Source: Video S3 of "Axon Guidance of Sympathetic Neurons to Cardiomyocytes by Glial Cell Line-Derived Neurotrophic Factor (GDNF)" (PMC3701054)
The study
The authors culture sympathetic neurons (SNs) from the superior cervical ganglia of newborn rats near heart muscle cells, and test what the neurotrophic factor GDNF does to axon growth and to contacts between the two cell types.

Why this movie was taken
It extends the test to cardiomyocytes derived from iPS cells (a Nanog-GFP knock-in line). Spontaneously beating clumps were microdissected from embryoid body outgrowths and placed about 1 mm from the SNs. Upper left: clump infected with adenovirus to overexpress GDNF (AdGDNF-iPSCMs). Upper right: mock-transfected clump (Mock-iPSCMs). The SNs should be the cells in the lower part; this is inferred from the layout. Transmitted light (the related figure says bright field), with no fluorescent marker shown. Time-lapse from 0 to 144 h; in the matching figure, time 0 is removal of the glass-ring separation. Frame interval is not given, and there is no clock or scale bar in the frames; many frames are repeats.

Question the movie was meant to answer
How do processes from the neurons grow over several days, and does growth differ between the two clumps?

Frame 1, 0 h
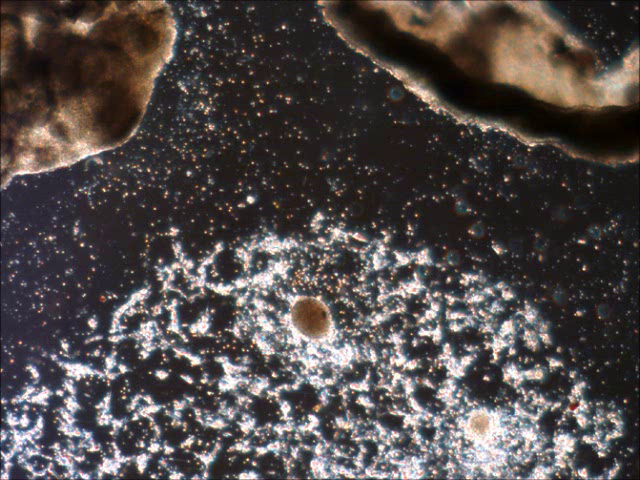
Newborn sympathetic neurons, taken from the superior cervical ganglia, are about to choose where to grow between two heart-cell targets. In the body, such axons extend by growth cones that read adhesive surfaces and target-derived factors, NGF above all, and then form release sites close to cardiomyocytes. GDNF, known to signal through GFRα1 and the RET receptor, may add to that attraction. The AdGDNF clump at upper left should secrete it in excess, while the mock clump at upper right supplies only what iPS-derived heart tissue makes itself, so directed growth should favour the left if GDNF attracts or promotes axons.

At the start, neither target appears to be innervated. Both clumps are thick, opaque multilayered tissue with smooth borders, and one still frame cannot show whether they beat. The presumed neurons have gathered into small clusters joined by short strands, a network whose arched front probably keeps the outline of the removed ring. Two compact round bodies within it are probably dense cell aggregates or ganglion fragments. Scattered particles, but no continuous processes, occupy the gap, although very fine neurites could escape detection. Glia and fibroblasts may also be present; nothing here labels cell type.

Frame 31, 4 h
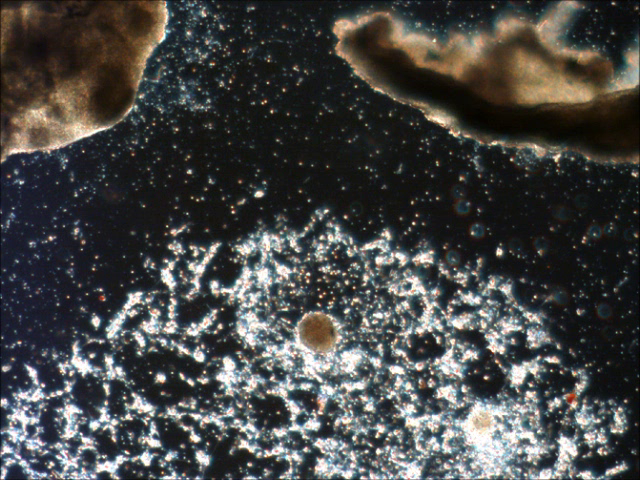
The heart-cell clumps are settling and reshaping, while the presumed neurons have not yet sent visible axons to either one. The mock clump changes most: its near end is now blunt and rounded and its far side lobed, probably because actomyosin tension and cell-cell adhesion are compacting freshly cut tissue, although tilting or sliding of a loosely attached piece would look similar. The AdGDNF clump's edge has drawn back slightly. Beside it, a faint granular patch has become more distinct, and small patches also border the mock clump. These may be stromal cells starting to spread from the clumps, or cells and debris already lying there.

The neuronal network keeps its arched front with only local rearrangement, and its larger round body has shifted and rounded up, as a weakly anchored aggregate would. Any GDNF gradient may still be building, and growth cones need time to organise, so the lack of a left-right difference says nothing yet about attraction.

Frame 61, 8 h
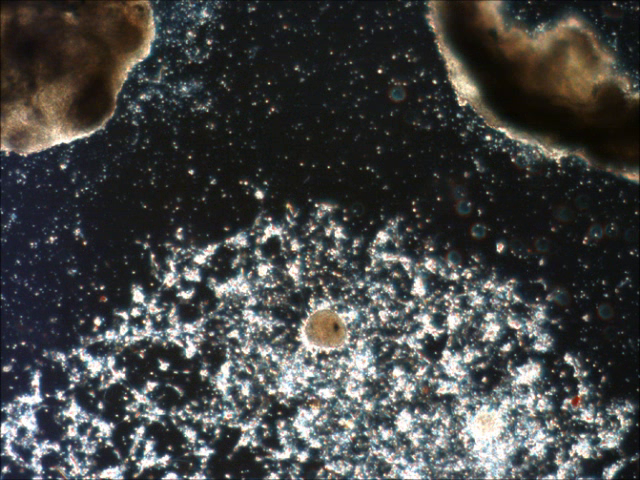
The neurons are still rearranging locally: their strands are breaking up into smaller, more evenly spread clusters, and finer grainy material now fills many of the spaces between them. Cells crawling apart, short neurites and flattening glia or fibroblasts could each contribute, and this contrast cannot separate them. The larger round aggregate has gained a bright, rough rim, possibly cells or short processes emerging. The arched front has barely advanced, and no continuous axon crosses toward either clump, so a GDNF preference remains untested.

The mock clump has withdrawn its near end, while farther along, its border has swung toward the neurons. A small granular patch between these regions stayed in place, so the tissue seems to have pivoted or bent near a local attachment; compaction alone, favoured earlier, fits less well. The AdGDNF clump's edge also drew back modestly, yet the neighbouring granular patch largely persists, suggesting substrate-attached cells or debris. The mock side's retreat lengthens the path axons must cover, a distance bias unrelated to GDNF.

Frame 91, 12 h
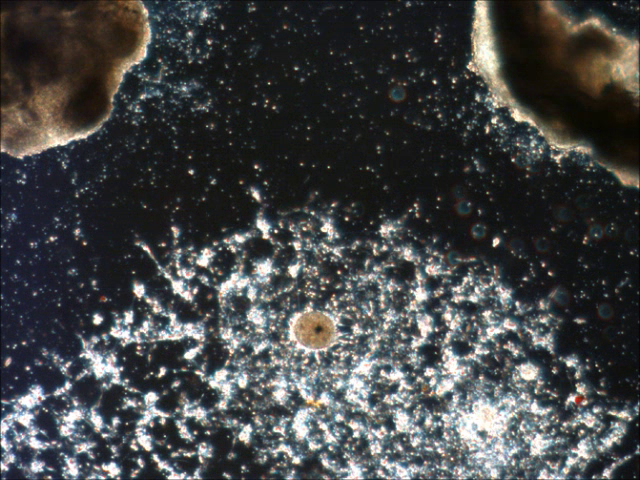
The presumed neurons are beginning to organise short, directed outgrowths. On the flank facing the AdGDNF clump, a straight strand now projects outward, and nearer the midline a previously separate front cluster is joined to the network by a stalk. Fine spokes radiate from the larger round aggregate, strengthening the case that its rough rim was emerging processes. These are probably bundled neurites, with some cells moving along them, though migrating glia could look similar. On the left flank, cells have drawn into clumps joined by strands, as neurite tension and cell-cell adhesion could produce.

The longest strand points broadly toward AdGDNF, but the front facing mock also has short projections and nothing spans the gap, so this is only a hint of bias. The mock clump has withdrawn further, uncovering a granular patch that stayed behind. That patch is therefore substrate-attached, and the retreat of the border beside it weakens the earlier idea of a fixed pivot there. AdGDNF tissue retreated only slightly, so the distance bias grows.

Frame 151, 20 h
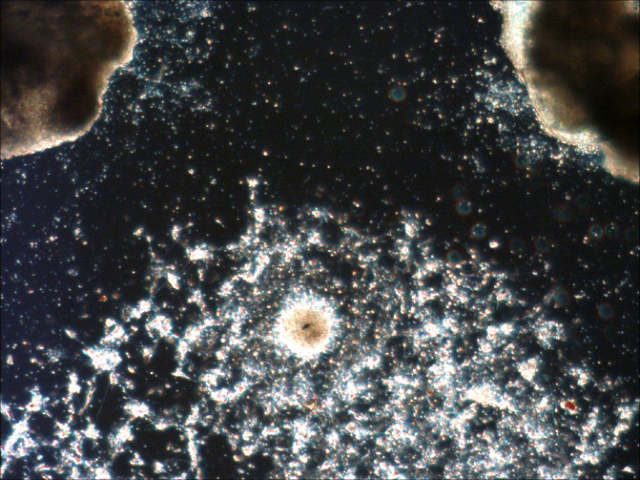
The larger round aggregate is probably now attaching and sending out processes: after little change until 16 h, it gains a dense radial fringe by 20 h. Neurites from a ganglion-like fragment fit best, perhaps with glia or other cells spreading among them, though a focus shift may exaggerate the brightness. The fringe is nearly even all round, so it indicates growth without preference for either clump.

On the AdGDNF-facing flank, cells keep drawing into clumps, leaving clearer gaps crossed by fine straight threads that look like neurites under tension. The outward strand I read at 12 h as a hint of bias has thinned and broken up, its tip barely farther out, so that hint weakens. The near-midline stalk advances only slightly. The bright mound on the mock-facing side flattens and disperses, perhaps by cell spreading.

Both clumps withdraw, mock farther, and each leaves its granular patch behind. Nothing spans the gap yet.

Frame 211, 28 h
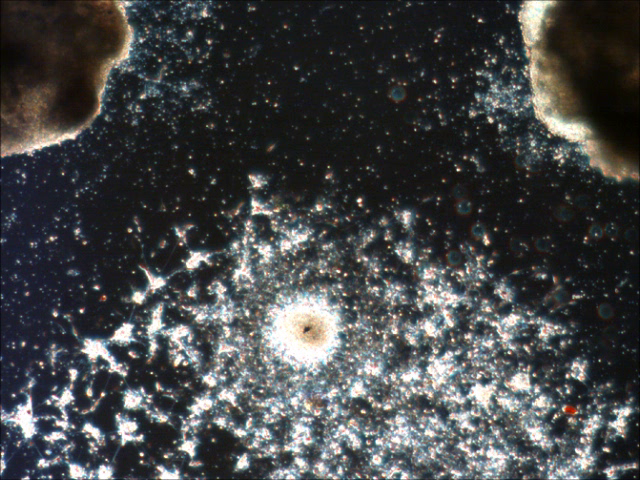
The neurons on the AdGDNF-facing flank are probably pulling their connections into bundled, tensioned neurites. By 28 h, neighbouring clumps have become compact and star-shaped, with straight strands running between them, and one link that began as a faint thread is now a distinct cord. Neurite adhesion and contractile pull, with cell bodies drawn along, would explain this, though migrating glia could help build the cords. One process also points outward from this flank, but its tip gains little ground.

The round aggregate's fringe widens on all sides, mostly late in the interval, supporting sustained outgrowth rather than a brief focus shift. The mock-facing flank now shows fine, elongated processes or spindle-shaped cells at its outer edge, so both flanks are extending and the bundling alone does not show GDNF attraction. The near-midline stalk barely advances.

The mock clump withdraws again, exposing more of the attached granular patch, while AdGDNF tissue moves little. The gap remains unbridged.

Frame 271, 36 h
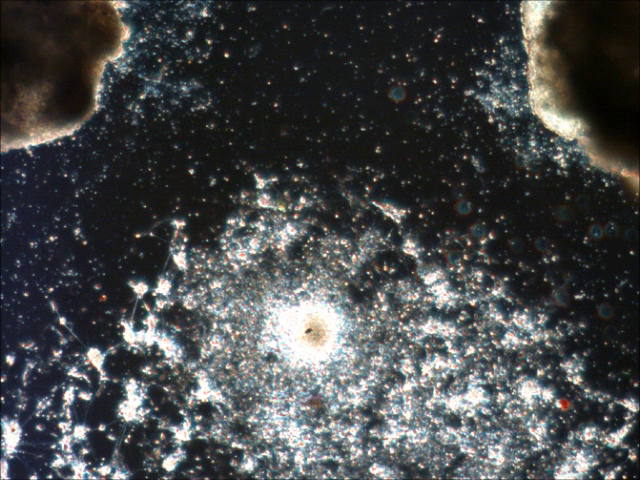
The round aggregate now appears to be feeding a broad carpet of fine outgrowth into the network. Its fringe spreads outward and grades into a granular halo, and the clumps around it lose their separate outlines. Neurites and outward-migrating cells probably both contribute, with no clear bias toward either clump.

On the AdGDNF-facing flank, tension still dominates. The chain of star-shaped clusters is drawn back toward the network by 32 h, then tightens around straight cords. One outlying cell or cluster stays out on a taut strand and by 36 h carries a side process reaching away from the network, probably an exploring neurite. The near-midline stalk has collapsed into rounded clusters, so it was not a stable advance.

On the opposite front, an oblique strand appears late, but it angles toward the midline rather than the mock clump. The fine processes seen on that flank at 28 h have largely faded. Both heart-cell clumps move little, so the mock retreat has slowed. The gap remains unbridged, leaving GDNF attraction unproven.

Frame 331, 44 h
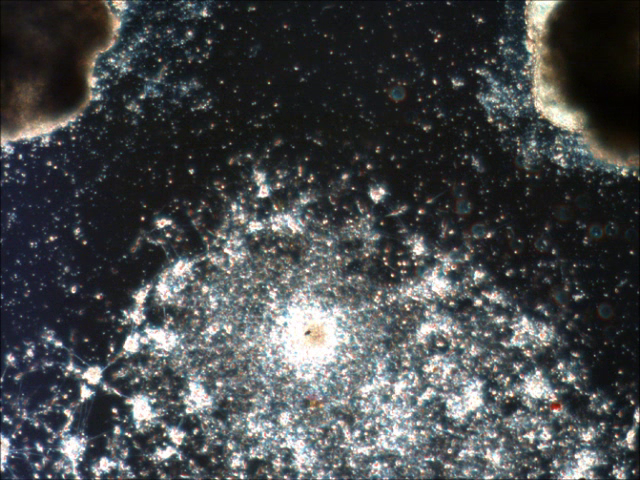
The outgrowth around the round aggregate is filling in the network, while tension draws the AdGDNF-facing flank into a smoother margin. Granular growth closes many of the gaps between clumps on both sides, probably as fine neurites and migrating cells spread together. By 44 h the left-flank clusters have drawn in against this carpet, and one outlying cluster has become a compact hub with straight cords to several neighbours, as bundled neurites pulling on it would produce.

Exploration beyond the front is brief. A thin process reaches from the near-midline front into the gap at 40 h but is no longer distinct at 44 h, suggesting retraction or detachment. The outpost with the side process stays out on thin threads without advancing. On the mock-facing side, the oblique strand has broken into a rounded cluster, while a fine process nearby now points outward.

Both heart-cell clumps withdraw modestly, leaving their patches behind. Neither is reached, and growth shows no sustained bias toward GDNF.

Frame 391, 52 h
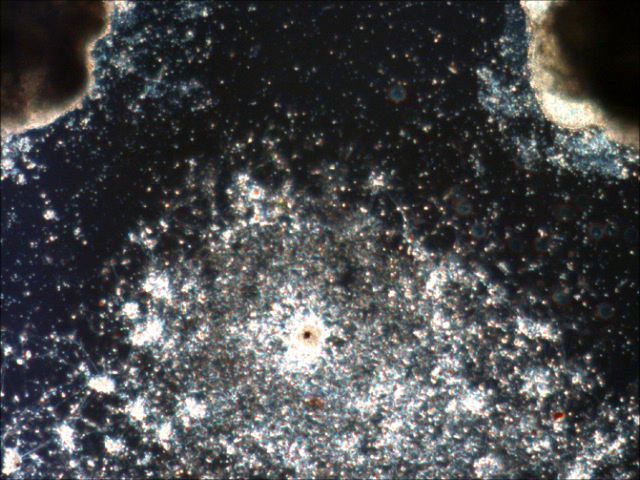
The round aggregate is probably spreading its contents into the surrounding carpet. Its dense fringe holds until 48 h, then narrows and thins by 52 h while fine granular material around it becomes more continuous. Outward-moving cells and neurites would do this, though a focus change could contribute to the dimming.

On the AdGDNF-facing flank, some tensioned links give way: the marginal chain separates into clusters by 48 h, and by 52 h the outlying hub has lost its distinct cord to the main network. Yet the front itself advances here. A fuzzy web of fine processes and cells moves into the ground ahead of it, raising coverage of that strip from about 5% to 13%, while the matching mock-facing strip stays near 7–9%. This is the first measurable lean toward AdGDNF, although a short new strand also appears on the mock-facing shoulder.

The AdGDNF clump is also probably shedding cells: bright clusters gather beyond its lower border on ground that had been almost bare since 4 h, so simple withdrawal cannot have just uncovered them. The mock clump, by contrast, exposes its patch as its lower border withdraws, mostly after 48 h. The gap remains unbridged.

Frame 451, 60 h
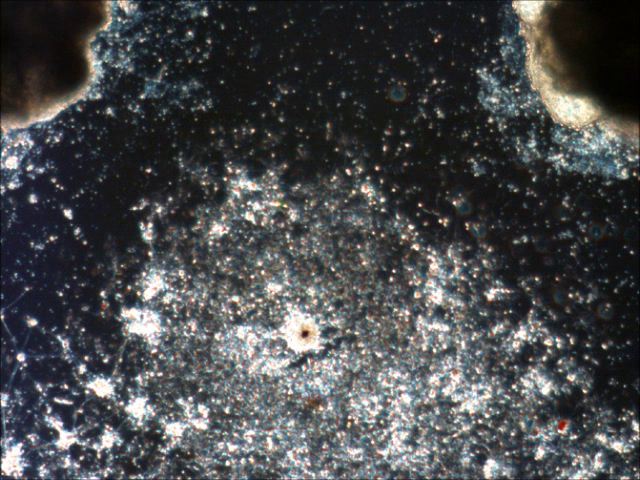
The neurons on the AdGDNF-facing flank are probably rebuilding bundled connections. Two marginal clusters merge by 56 h, and a thread from the merged mass toward the outlying hub becomes a clearer strand by 60 h, so the network is not simply coming apart. Nearby, paired threads tethering a small cluster at 56 h appear as one cord by 60 h, consistent with neurites zippering together, a balance of adhesion and tension measured in olfactory axons (PMC5478281). Long, fine processes also extend outward at the far left.

Ahead of the front, growth continues mainly on the AdGDNF-facing side, where coverage rises from about 13% to 16% while the mock-facing side stays near 9%. Fine threads near the midline at 56 h are indistinct by 60 h, suggesting another brief exploration. The round aggregate's halo shrinks to less than half its 56 h extent and a cleft opens beside it, perhaps as contractile pull separates it from the sheet.

Cells keep accumulating beside the AdGDNF clump although its border holds still, which fits outward migration better than uncovering. The mock clump's upper border edges slightly toward the gap, a small reversal. Neither clump is visibly reached, so the bias is growing but its cause is open.

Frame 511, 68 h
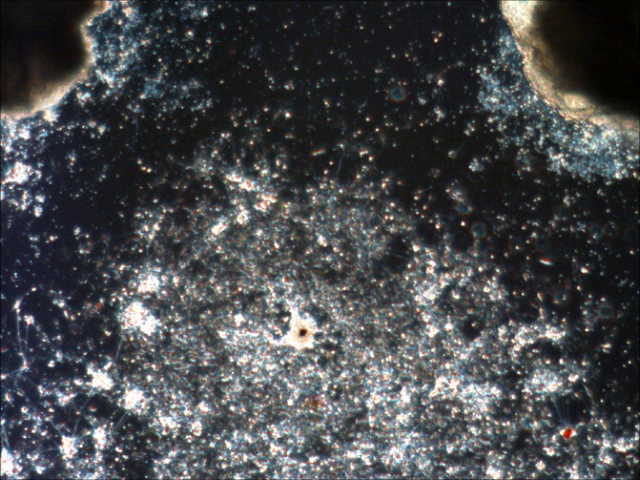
The neurons' carpet is probably remodelling into an evenly spread network of fine neurites and migrating cells, with tension opening local gaps. The round aggregate's rough rim holds to 64 h, then draws into a star with thick arms and cleared ground around it. The cleft seen at 60 h has largely filled, so it was not a lasting separation. Rounded openings also appear in the mock-facing sheet by 64 h and shift or shrink by 68 h, as a reorganising mesh would do.

On the AdGDNF-facing flank, the cord to the outlying hub persists, strengthening the case for a stable bundle, while a marginal cluster loosens into the advancing carpet. That side keeps gaining ground, especially nearer the clump and out on the flank, whereas the matching mock-facing areas show no comparable gain. By 68 h, elongated cells or aligned bundles mark the near-midline front, and fine processes also project from its mock-facing side.

The mock clump's near end flattens while its upper border pushes further into the gap. AdGDNF tissue withdraws slightly, and the cells beyond its lower border now cover over two-fifths of a strip that was almost bare before 48 h. Neither clump is visibly reached; the lean toward AdGDNF is clear, but neurites, migrating cells and distance cannot yet be separated as its cause.

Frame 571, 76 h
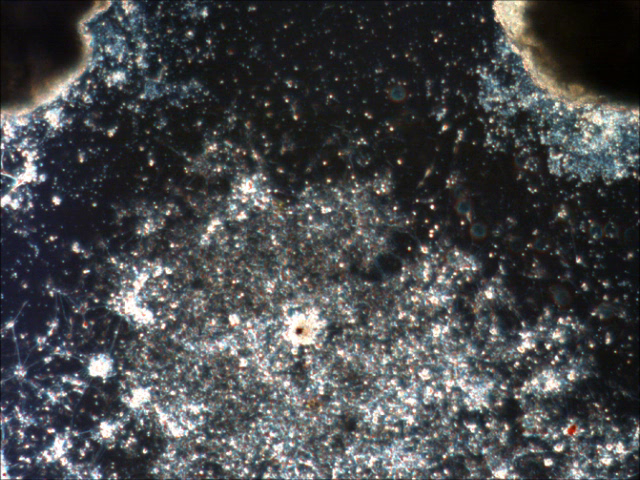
The neurons on the AdGDNF-facing flank are probably consolidating their bundles while a finer, branched web grows at the edge. By 72 h two marginal clusters have joined into a crescent, as adhesion and contractile pull would produce, and by 76 h it loosens a little. Its cord to the outlying hub persists while the hub rounds up, supporting a lasting connection. Farther out, cells link into a star-shaped node, and by 76 h fine processes fan between this web and the crescent.

The round aggregate's thick arms give way to an even, rough rim by 72 h as surrounding growth refills the cleared ground, so its star shape was temporary. An opening in the mock-facing sheet widens late.

By 76 h a thin thread from the near-midline front angles toward AdGDNF, but spindle-shaped cells or processes also lie toward mock. Beside AdGDNF, an attached cluster extends processes, possibly stromal cells. The mock clump still shifts into the gap above while its near end withdraws. No continuous contact is visible with either clump.

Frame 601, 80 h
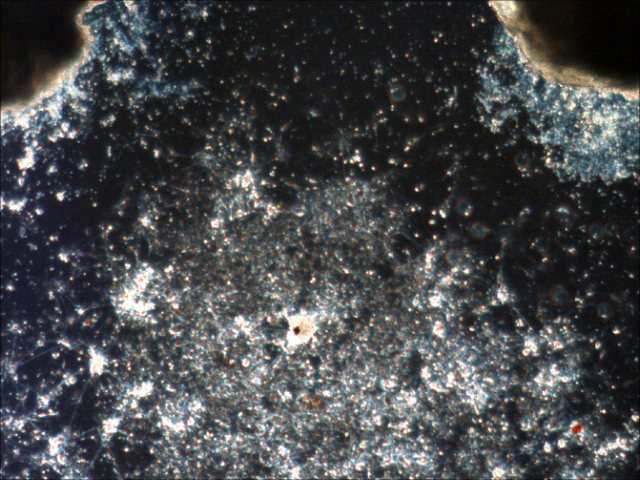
The neurons' mock-facing flank is now exploring too. A cluster on that shoulder has gathered into a bright mass with a tapered strand reaching into the gap, roughly toward mock, probably bundled neurites with cells moving along them. The spindle-shaped cells seen nearby at 76 h have moved or changed shape, so they look more like motile cells, perhaps glia or fibroblasts, than stable axons. This outgrowth weakens any simple reading of GDNF-only attraction.

On the AdGDNF-facing flank, the crescent contracts into a compact mass, while the hub shrinks and elongates, as pull along its cord could produce. The star-shaped node loses its form and gives way to fine arched processes, so that web was still exploratory. The round aggregate becomes angular again with ground cleared beside it, and the mock-facing opening mostly refills.

The mock clump's lower border withdraws, leaving its patch attached but with new gaps. The attached cluster beside AdGDNF loses its processes. I see no continuous bridge to either clump.

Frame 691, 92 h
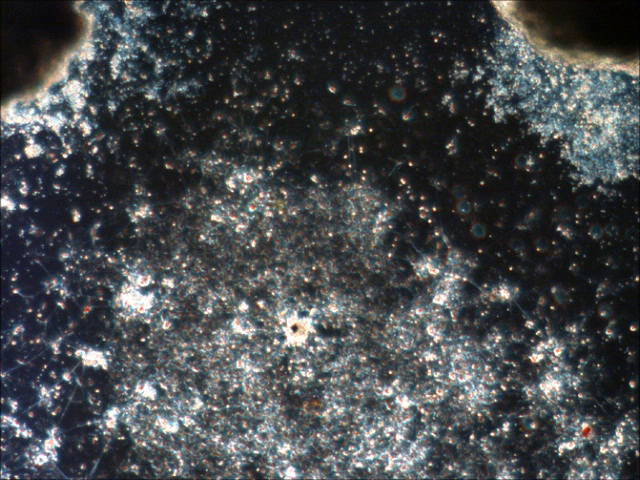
The neurons on the mock-facing shoulder keep exploring, but without a lasting advance. The tapered strand seen at 80 h is gone by 84 h, leaving a compact cluster that stays out ahead of the sheet. A thin process with a bright swelling lies in that gap at 88 h; by 92 h a compact, elongated body stands nearby, so a motile cell that drew in its process fits at least as well as a retracting neurite. Fine straight threads link the shoulder's clusters sideways by 92 h, as bundling neurites would.

Near the midline, straight fine threads stand in the gap ahead of the front from 84 h, and others run toward AdGDNF. They are probably exploring neurites, though continuity to either clump cannot be traced. The AdGDNF-facing front is now the more heavily covered: about 23% of the ground just ahead of it, against 8% on the mock-facing side.

On the left flank, longer straight threads appear and the compact hub flattens late, probably under pull from its cords. The mock-facing opening reappears by 84 h and closes again, while the mock clump's border withdraws from its attached patch.

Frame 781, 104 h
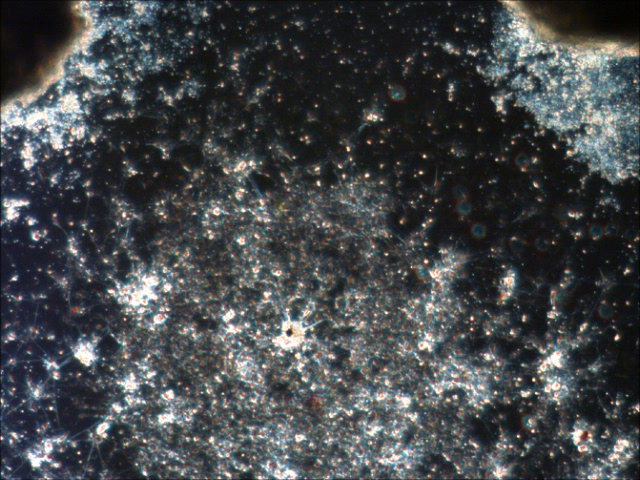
The neurons' outgrowth stays denser on the side facing AdGDNF, where a branching web of fine processes fills ground ahead of the front. Processes are distinct there by 96 h, form arches around rounded openings by 100 h and persist in altered form at 104 h. Coverage just ahead of the front peaks near 27% at 96 h and eases to about 21%, while the left flank still gains; matching mock-facing ground holds near 5–8%. Neurites bundling together with motile glia or fibroblasts would produce this. Near the midline, an oblique strand studded with cells extends into the gap at 100 h, leaning toward the mock side, then shortens into a small cluster with a fine tail, probably by retraction or contraction.

On the mock side, the threads linking the shoulder clusters vanish, so they were not stable bundles. Farther out, a long, branched process at 96 h remodels but does not disappear: a thinner, curved process still follows much the same route at 104 h. Growth toward mock therefore occurs, but sparsely. The leftward bias is strong here, although the shorter path to AdGDNF's patch could contribute.

The left-flank hub becomes compact with radiating cords, so its flattening was temporary. The round aggregate sends out straight arms only by 104 h. The mock clump withdraws mainly after 96 h, and no continuous axon can be traced to either clump.

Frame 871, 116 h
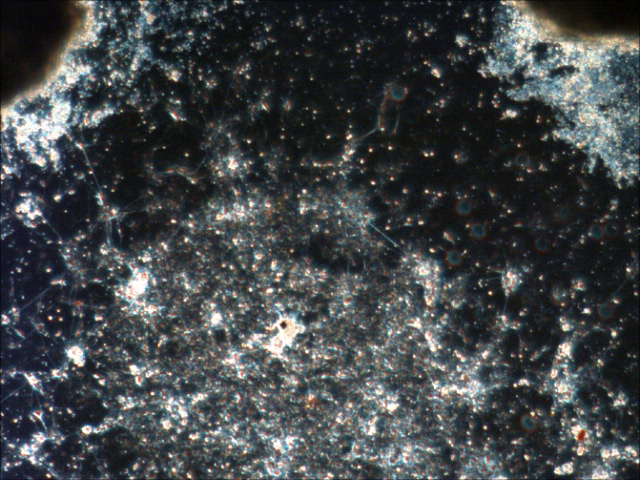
The neurons' network now appears to have linked up with the cells or matrix attached beside the AdGDNF clump. A node on that flank holds a fine strand reaching outward at 108 h. Its far end lies closer to the attached patch by 112 h, and by 116 h a thicker, nearly straight cord meets the patch edge, while parallel threads tie the node back to the network. Neurites adhering into a bundle and pulled taut fit best, though processes from patch cells could have met them. The patch formed on formerly bare ground, so its cells probably migrated there. This is the first traceable bridge and strengthens the AdGDNF bias, but it stops at the patch, so contact with cardiomyocytes is unproven and the shorter path still counts.

Near the midline, the strand that shortened at 104 h is long again by 112 h and forked by 116 h. It leans toward the mock side but ends in open ground, so not all exploration heads for AdGDNF. A taut thread joins the front to the mock-facing shoulder, running sideways as tension opens a gap in the sheet behind. The round aggregate loses its straight arms, while the mock patch's outer margin breaks up without any visible link.

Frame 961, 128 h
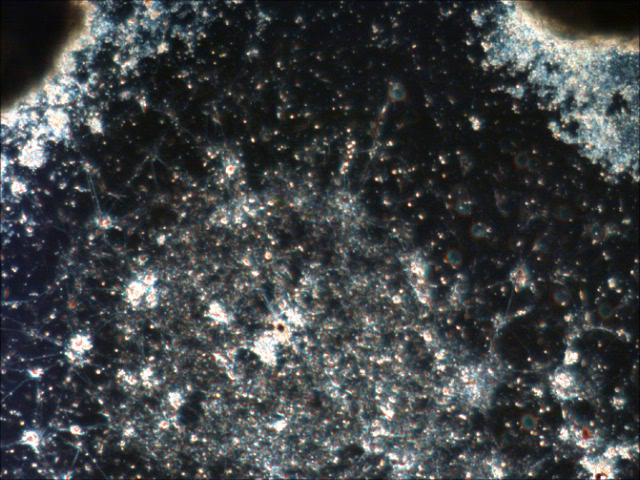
The neurons' link toward AdGDNF is being remodelled rather than lost. The cord of 116 h loosens by 120 h into two or more thinner threads fanning from the same node. At 124 h a paired, straight bundle stands there, and faint threads continue from its tip to the edge of the attached patch. By 128 h the inner part is still a distinct bundle, but the last stretch to the patch is too faint to follow with confidence. Neurites unzippering and re-bundling under tension would explain this, with the weakest hold at the patch end. Exploration on that side continues: star-shaped, branching processes appear between front and patch by 124 h and spread by 128 h.

Within the network, cells keep gathering into compact clusters. The left-flank hub elongates until 124 h, then rounds up with radiating threads, and new bright clusters condense in the carpet, as adhesion and neurite tension would produce.

The midline strand loses its fork by 120 h and by 128 h runs straight, apart from its beaded base, still leaning toward mock. The mock-facing shoulder's taut thread comes and goes, while farther out processes arch around openings; none visibly reaches mock. The leftward bias survives, without proven cardiomyocyte contact.

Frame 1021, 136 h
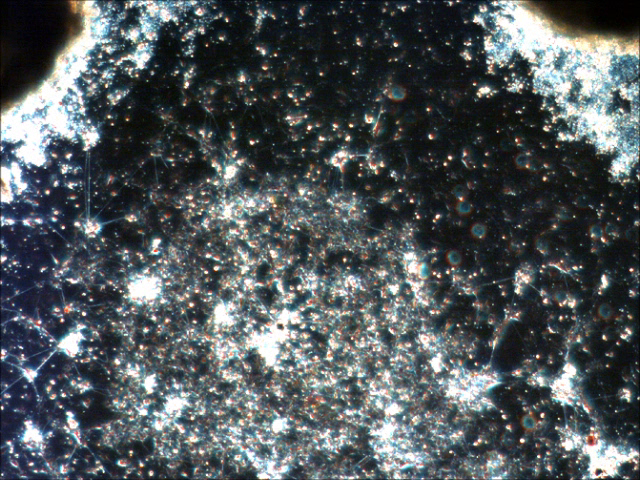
The neurons' link to the patch beside the AdGDNF clump is distinct again along its length. The bundle that stayed on the node through 128 h reaches almost to the patch as one strand by 132 h, and by 136 h two parallel, nearly straight threads run from the node to the patch edge, which bulges toward them. Regrowth or re-adhesion of the outer stretch, or processes from patch cells meeting neurites, would explain this, and tension probably straightens the threads. The node also gains side threads back toward the network. The link still ends in the patch, so cardiomyocyte contact remains unproven.

On the left flank, the hub turns angular, with a thick cord to a neighbouring node, mostly after 132 h. The mock-facing shoulder is pulled to a point beside an oval opening, linked sideways to outer clusters, not to mock. The midline strand shortens. A brighter final image exaggerates density, but not these new connections, so the leftward bias persists.

